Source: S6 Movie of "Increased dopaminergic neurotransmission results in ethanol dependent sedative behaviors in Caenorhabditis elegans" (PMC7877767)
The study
The authors put worms on food-free agar plates spread with 400 mM ethanol, film their crawling, and test how dopamine signalling affects it. They score the number and amplitude of body bends separately for the anterior and posterior halves of the body.

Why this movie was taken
It is one of a set comparing wild-type and dop-2 mutant worms with or without PDE neurons. dop-2 encodes a D2-like dopamine autoreceptor; PDE is a dopaminergic sensory neuron pair in the posterior half of the body. Here a dop-2 mutant had its PDE neurons destroyed with a two-photon laser at the L2 larval stage, grew to young adulthood, and was filmed at 120 min of ethanol exposure. Companion movies show mock-ablated dop-2 worms and mock- or PDE-ablated wild type. Single transmitted-light view of a worm on a plate; no fluorescent marker. Methods give recordings of 1 min at 10 frames per s; playback speed of this file is uncertain. No clock or scale bar.

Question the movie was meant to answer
How does a dop-2 mutant lacking PDE neurons move after 120 min on ethanol, in the front and rear halves of its body?

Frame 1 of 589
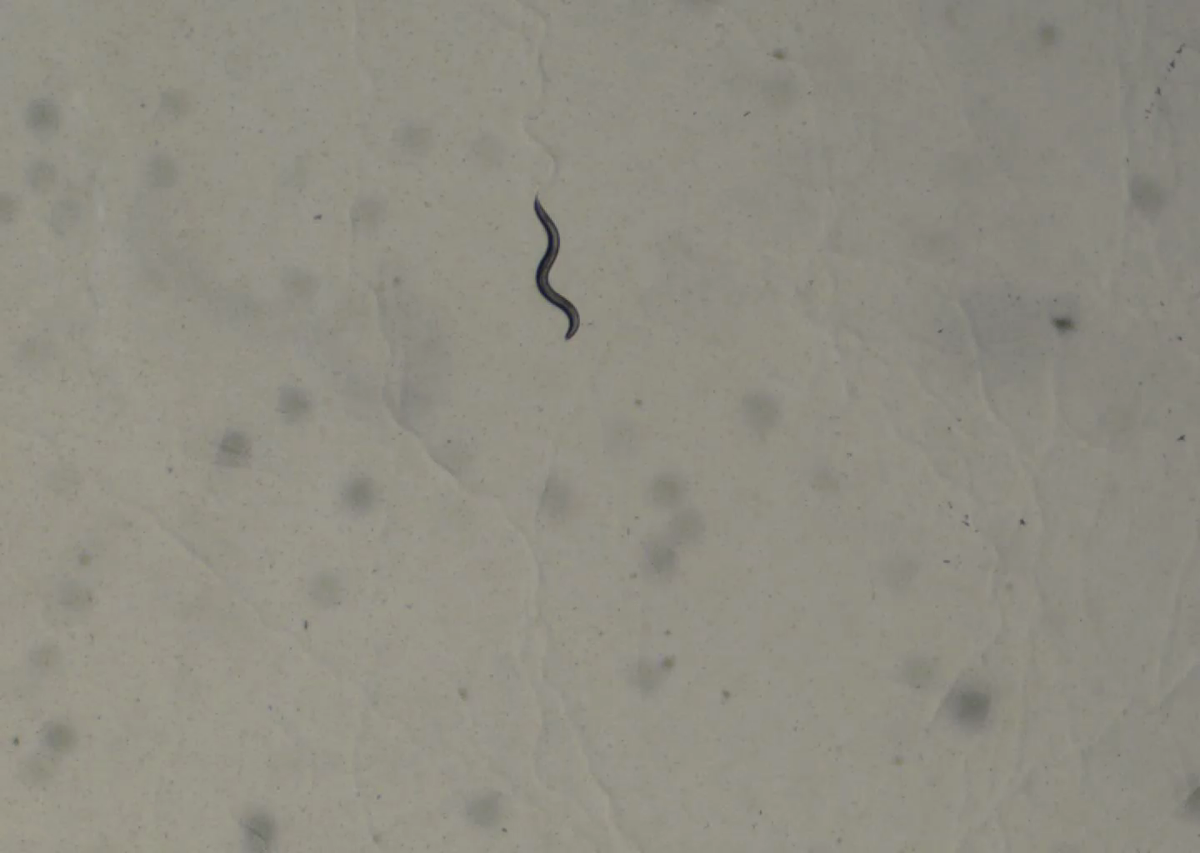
The system is a young adult *C. elegans* crawling by passing dorsoventral bends along its body. Excitatory cholinergic motor neurons contract muscle on one side while GABAergic neurons relax the opposite side, and stretch feedback between neighbouring segments helps carry each bend from head to tail. Dopamine, from head neurons (CEP, ADE) and the posterior PDE pair, tunes this circuit. DOP-2 is an autoreceptor thought to restrain dopamine release, so its loss should leave dopamine signalling less checked, perhaps especially under ethanol, which depresses movement in worms generally. Removing PDE asks whether that posterior source is what alters rear-body movement in the mutant, while the head dopamine neurons remain.

After 120 min on ethanol, this animal still holds a coordinated crawling posture: alternating bends run through both halves, with no coil, kink or limp, straight rear segment. Muscle on opposite sides is therefore being activated in alternation along the whole body. The finer, tapered end is probably the tail, and a faint sinuous groove in the agar leads up to it, suggesting that the worm has been crawling forward with the blunter end leading. One frame shows posture only; whether both halves propagate bends, and how fast, must come from later frames.

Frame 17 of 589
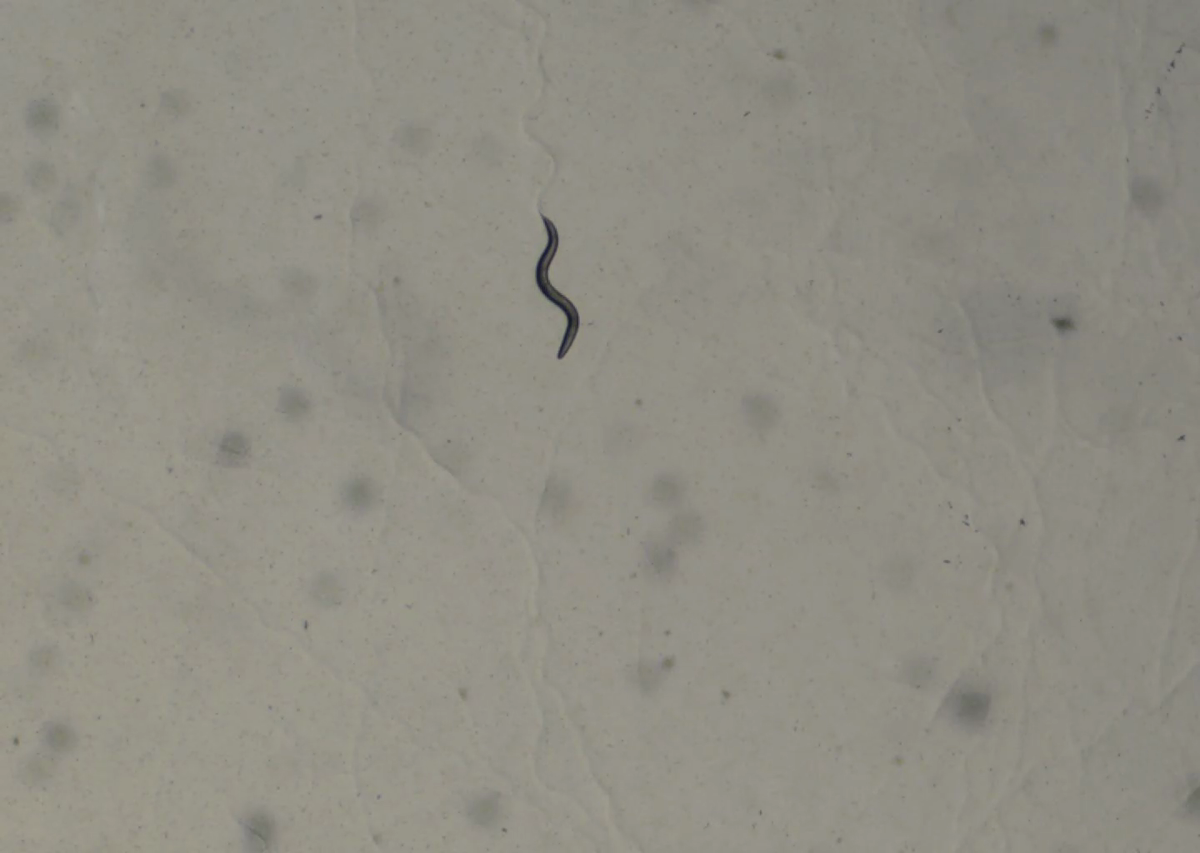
The worm is crawling forward, with bends passing backward through both halves of its body. Its blunt end advances while the tapered tail draws along the same curve, leaving the fresh groove behind it, so the head-tail assignment now looks sound. The main bends stay almost fixed on the agar as the body slides through them. Relative to the body, each bend has therefore moved tailward, with little slipping.

The head has extended from its hooked start, so the foremost bend now sits farther behind the tip. Head motor circuits probably set this new path, and B-type cholinergic motor neurons, which drive forward crawling and respond to neighbouring bends, probably carry it rearward. The posterior half follows without stalling, so PDE is not needed for basic propagation here.

The advance is about one-eighth of a body length, a little under a quarter of a bend cycle. Each camera image is shown three times in this file, so at 10 images per s the interval lasts only about 0.5 s. On that reading the worm moves near 0.2 body lengths per s, an ordinary crawling pace with no obvious ethanol slowing, though the interval is too brief to judge bend rate.

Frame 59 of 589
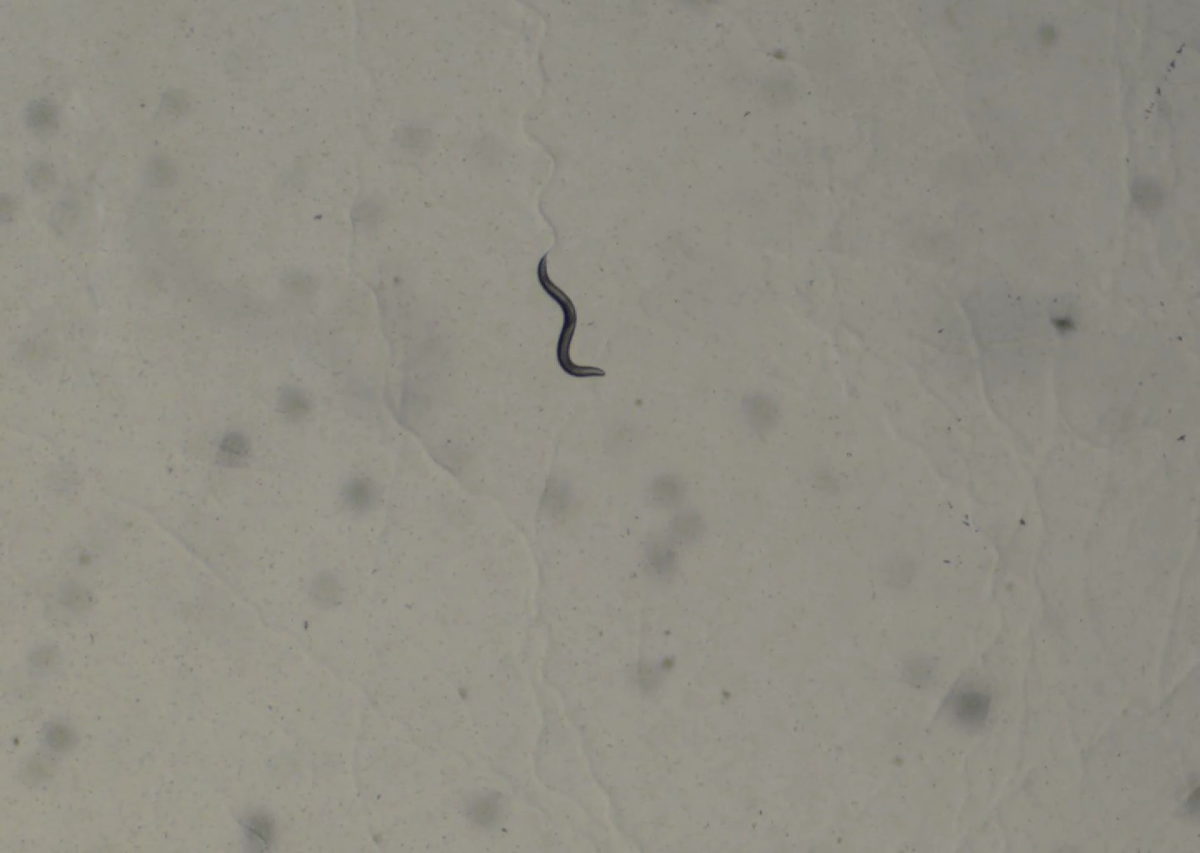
The worm keeps crawling forward and starts a new bend at its head while older bends are passed out through the rear. The head swings to the opposite side and then deepens into nearly a right-angle hook. Head motor neurons and neck muscle are probably steering a turn, though this could just be a deep swing of the normal cycle.

Meanwhile the former anterior bend now lies at midbody, and the former posterior bend has reached the tail. Both stay nearly fixed on the agar, and the tail leaves a fresh curved groove, so the rear half is still carrying the wave without PDE. Its curvature is gentler than the new head bend, but one turn cannot establish a lasting front-rear difference.

The animal advances about a quarter of its body length, nearly half a bend cycle, since one full wave spans only about 60% of the body. Counting three repeated frames per camera image, this takes about 1.4 s at 10 images per s. That implies a cycle near 3 s, somewhat slower than the roughly 2 s typical of wild-type crawling (PMC7986531), but not a clear sign of ethanol depression without the companion worms.

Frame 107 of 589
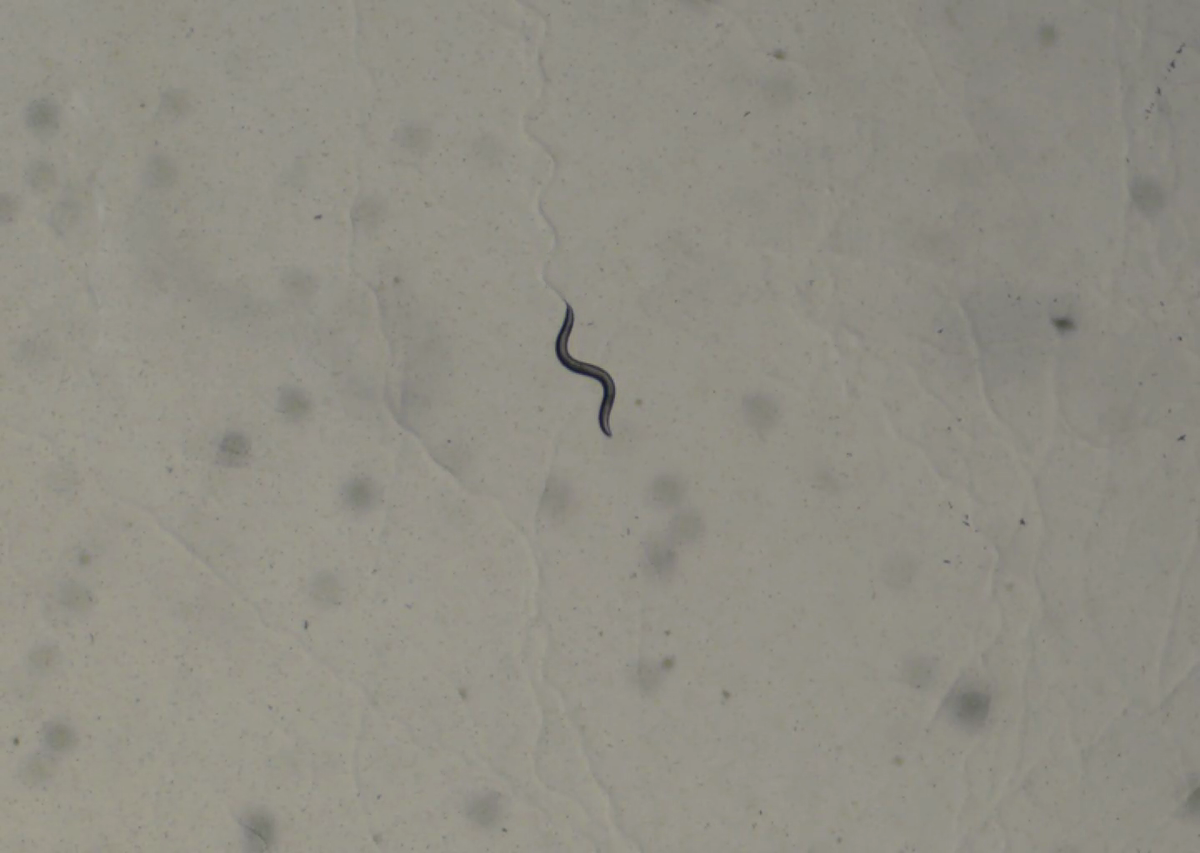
The worm completes a little over half a bend cycle while crawling steadily forward, and the deep bend it made at the head has now been carried into its rear half. That bend stays almost fixed on the agar as the body slides through it, and it keeps much of its depth behind midbody, comparable to the new opposite bend in the front half. The gentler rear curvature seen earlier therefore probably reflected a shallower bend passing through, not a weak posterior. Rear motor neurons and muscle can carry a strong bend without PDE.

The head straightens, swings to the opposite side, and its tip is just starting back again. Overall heading is largely kept, so the earlier hook was a deep swing of the normal cycle rather than a sustained turn.

The body advances over a third of its length in about 1.6 s at 10 camera images per s. A full cycle therefore takes roughly 2.8 s, within the ordinary range for crawling, though below the most common wild-type rate. Any effect of ethanol, genotype or ablation on this rhythm needs the companion worms.

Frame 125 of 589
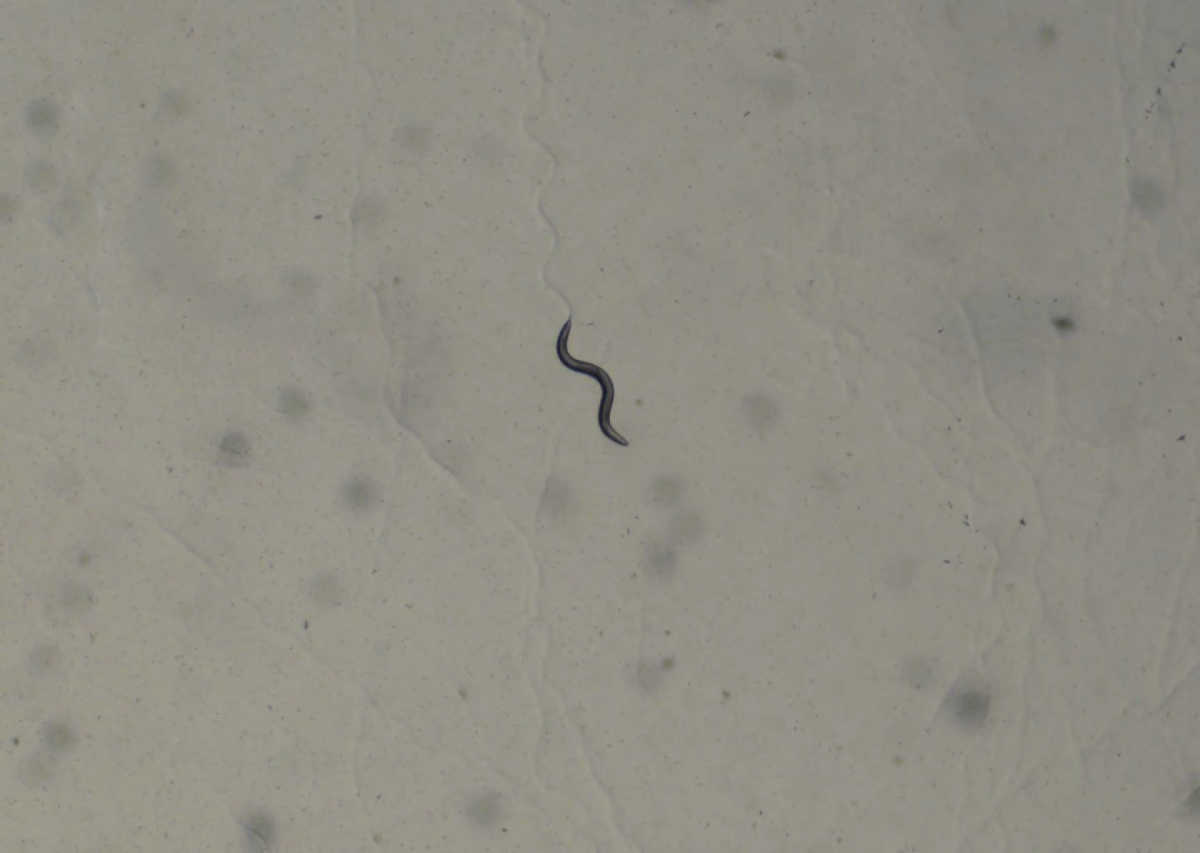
The head motor circuit has reversed its bending and started the next body wave, while the worm keeps crawling forward without pausing. The head tip, only just turning back before, now swings steadily outward and leaves a new shallow bend in the neck. Neck muscle on one side is probably now contracting as the opposite side relaxes.

The two older bends hold nearly still on the agar as the body slides through them, so each now sits closer to the tail. The rear bend keeps its depth as it nears the tail, which follows it into the existing groove. This supports the earlier reading that the posterior passes strong bends without PDE.

The worm advances about one-tenth of its length, roughly a sixth of a bend cycle, in about 0.6 s at 10 camera images per s. The pace is slightly lower than in the previous half-cycle, but still fits a regular cycle near 3 s. Front-rear coordination is intact; only the companion movies can show whether drug, genotype or ablation alters the rhythm.

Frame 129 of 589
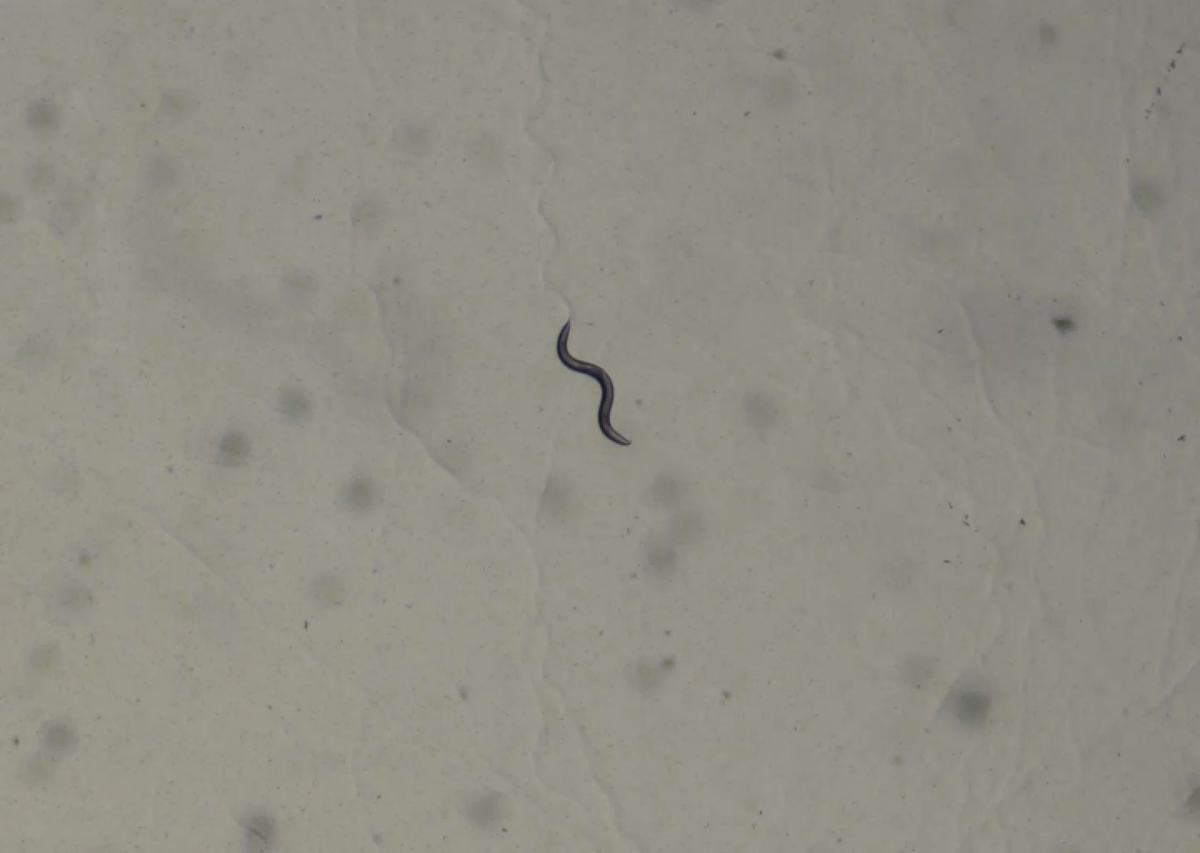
The worm continues the same forward crawl, with no visible change in motor state. Its head tip advances by only about 2–3% of body length, still swinging outward and deepening the new neck bend slightly, while the tail tip slips a similarly small distance along its groove. The bends behind the head keep their shape and stay in place on the agar, so front and rear are still moving together.

That small step matches the pace of the preceding interval, so the worm has neither paused nor reversed. The neck muscle that began this bend is probably still contracting. With each camera image shown three times, only one or two new images and little over 0.1 s separate these frames. That is too little of a roughly 3 s cycle to say anything new about bend rate or depth in either half, or about the effect of losing PDE.

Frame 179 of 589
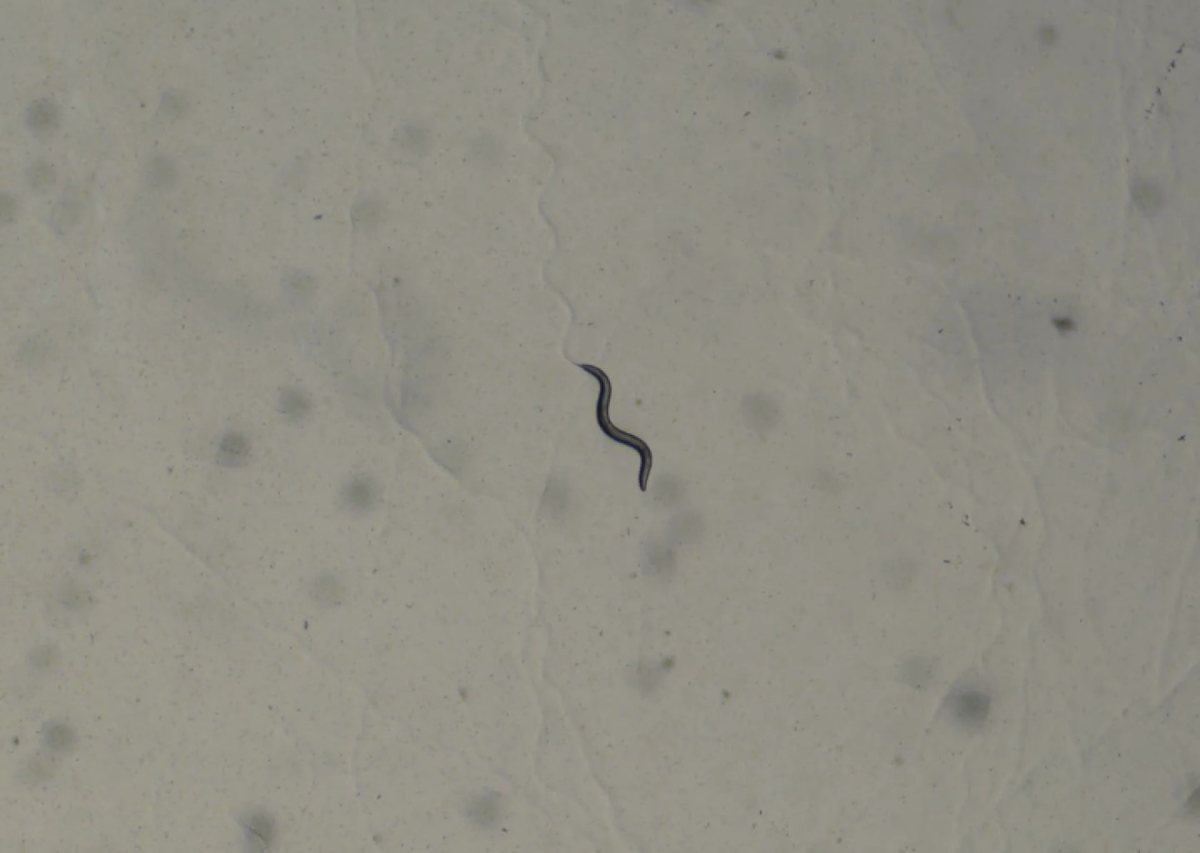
The worm completes another half-cycle of forward crawling, so its posture is now roughly the mirror image of where it began: each segment of the body has switched its bending direction. The head finishes its outward swing, reverses without a pause and curls the other way, probably as neck motor circuits switch contraction to the opposite muscle side. The neck bend that was still shallow deepens and now sits at midbody, while the former midbody bend has passed into the tail half. The tail slides out of its old deep bend, whose curve remains as a groove in the agar.

The body again gains about a third of its length, matching the earlier half-cycle. At 10 camera images per s, this repeats the cycle of just under 3 s, so the rhythm is stable. The rear bend is not obviously shallower than the front one, and both halves share the same wave, so this PDE-ablated *dop-2* worm shows no selective posterior failure here. Whether ablation rescued that needs the mock-ablated *dop-2* movie.

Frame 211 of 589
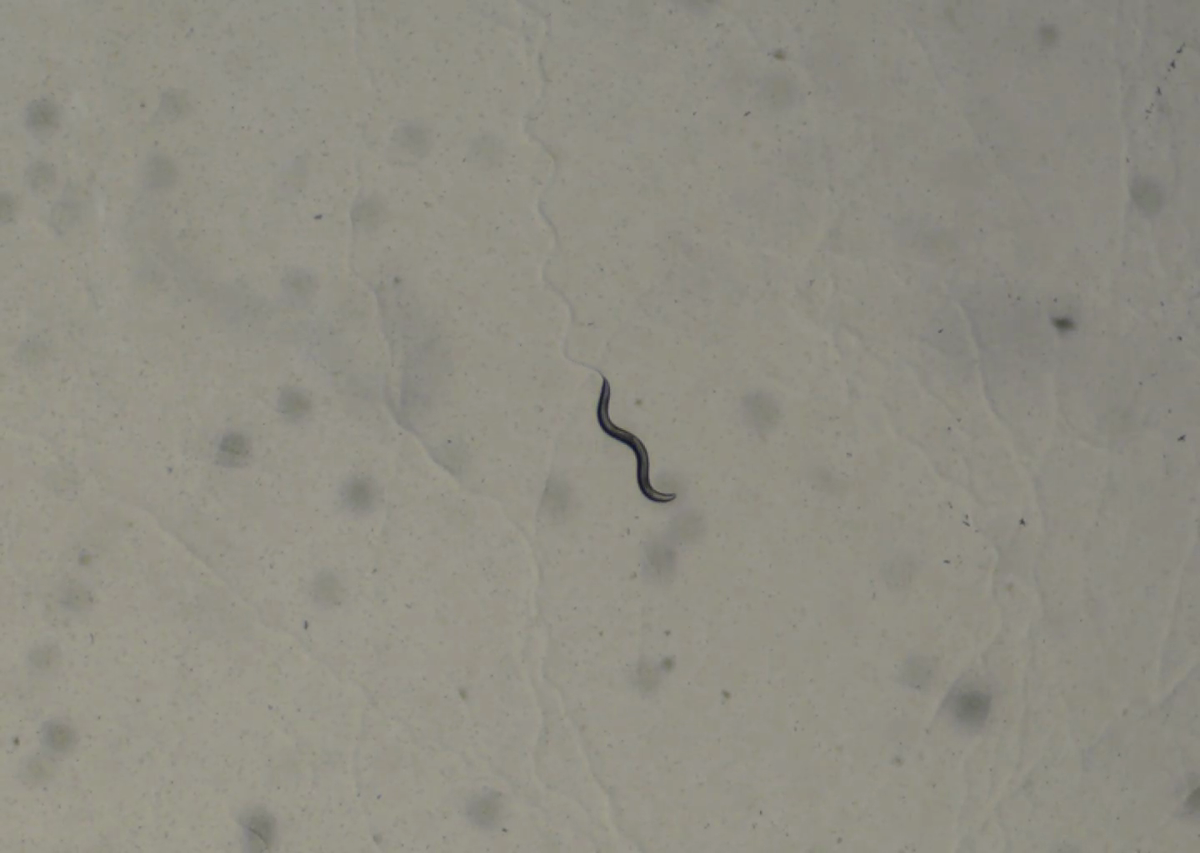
The worm continues forward but slows partway through, and its head circuit swings the front to the opposite side. The head tip first straightens from its previous curl, then bends outward into nearly a right-angle hook, much like the earlier one that proved to be an ordinary deep head swing. Neck muscle on the newly shortened side is probably contracting strongly.

Behind it, the established bends hold their places on the agar while the body slides through, and the tail leaves its last curve behind as a fresh groove. The rear half therefore still carries the wave without PDE.

Overall the worm gains under a fifth of its length, about a quarter cycle, with the later advance at roughly half the early pace. The drop is quick: at 10 camera images per s, speed falls within a few tenths of a second from about 0.2 to nearer 0.1 body lengths per s. Head and tail slow together, suggesting weaker whole-body forward drive rather than rear failure; ethanol or ordinary fluctuation could explain it.

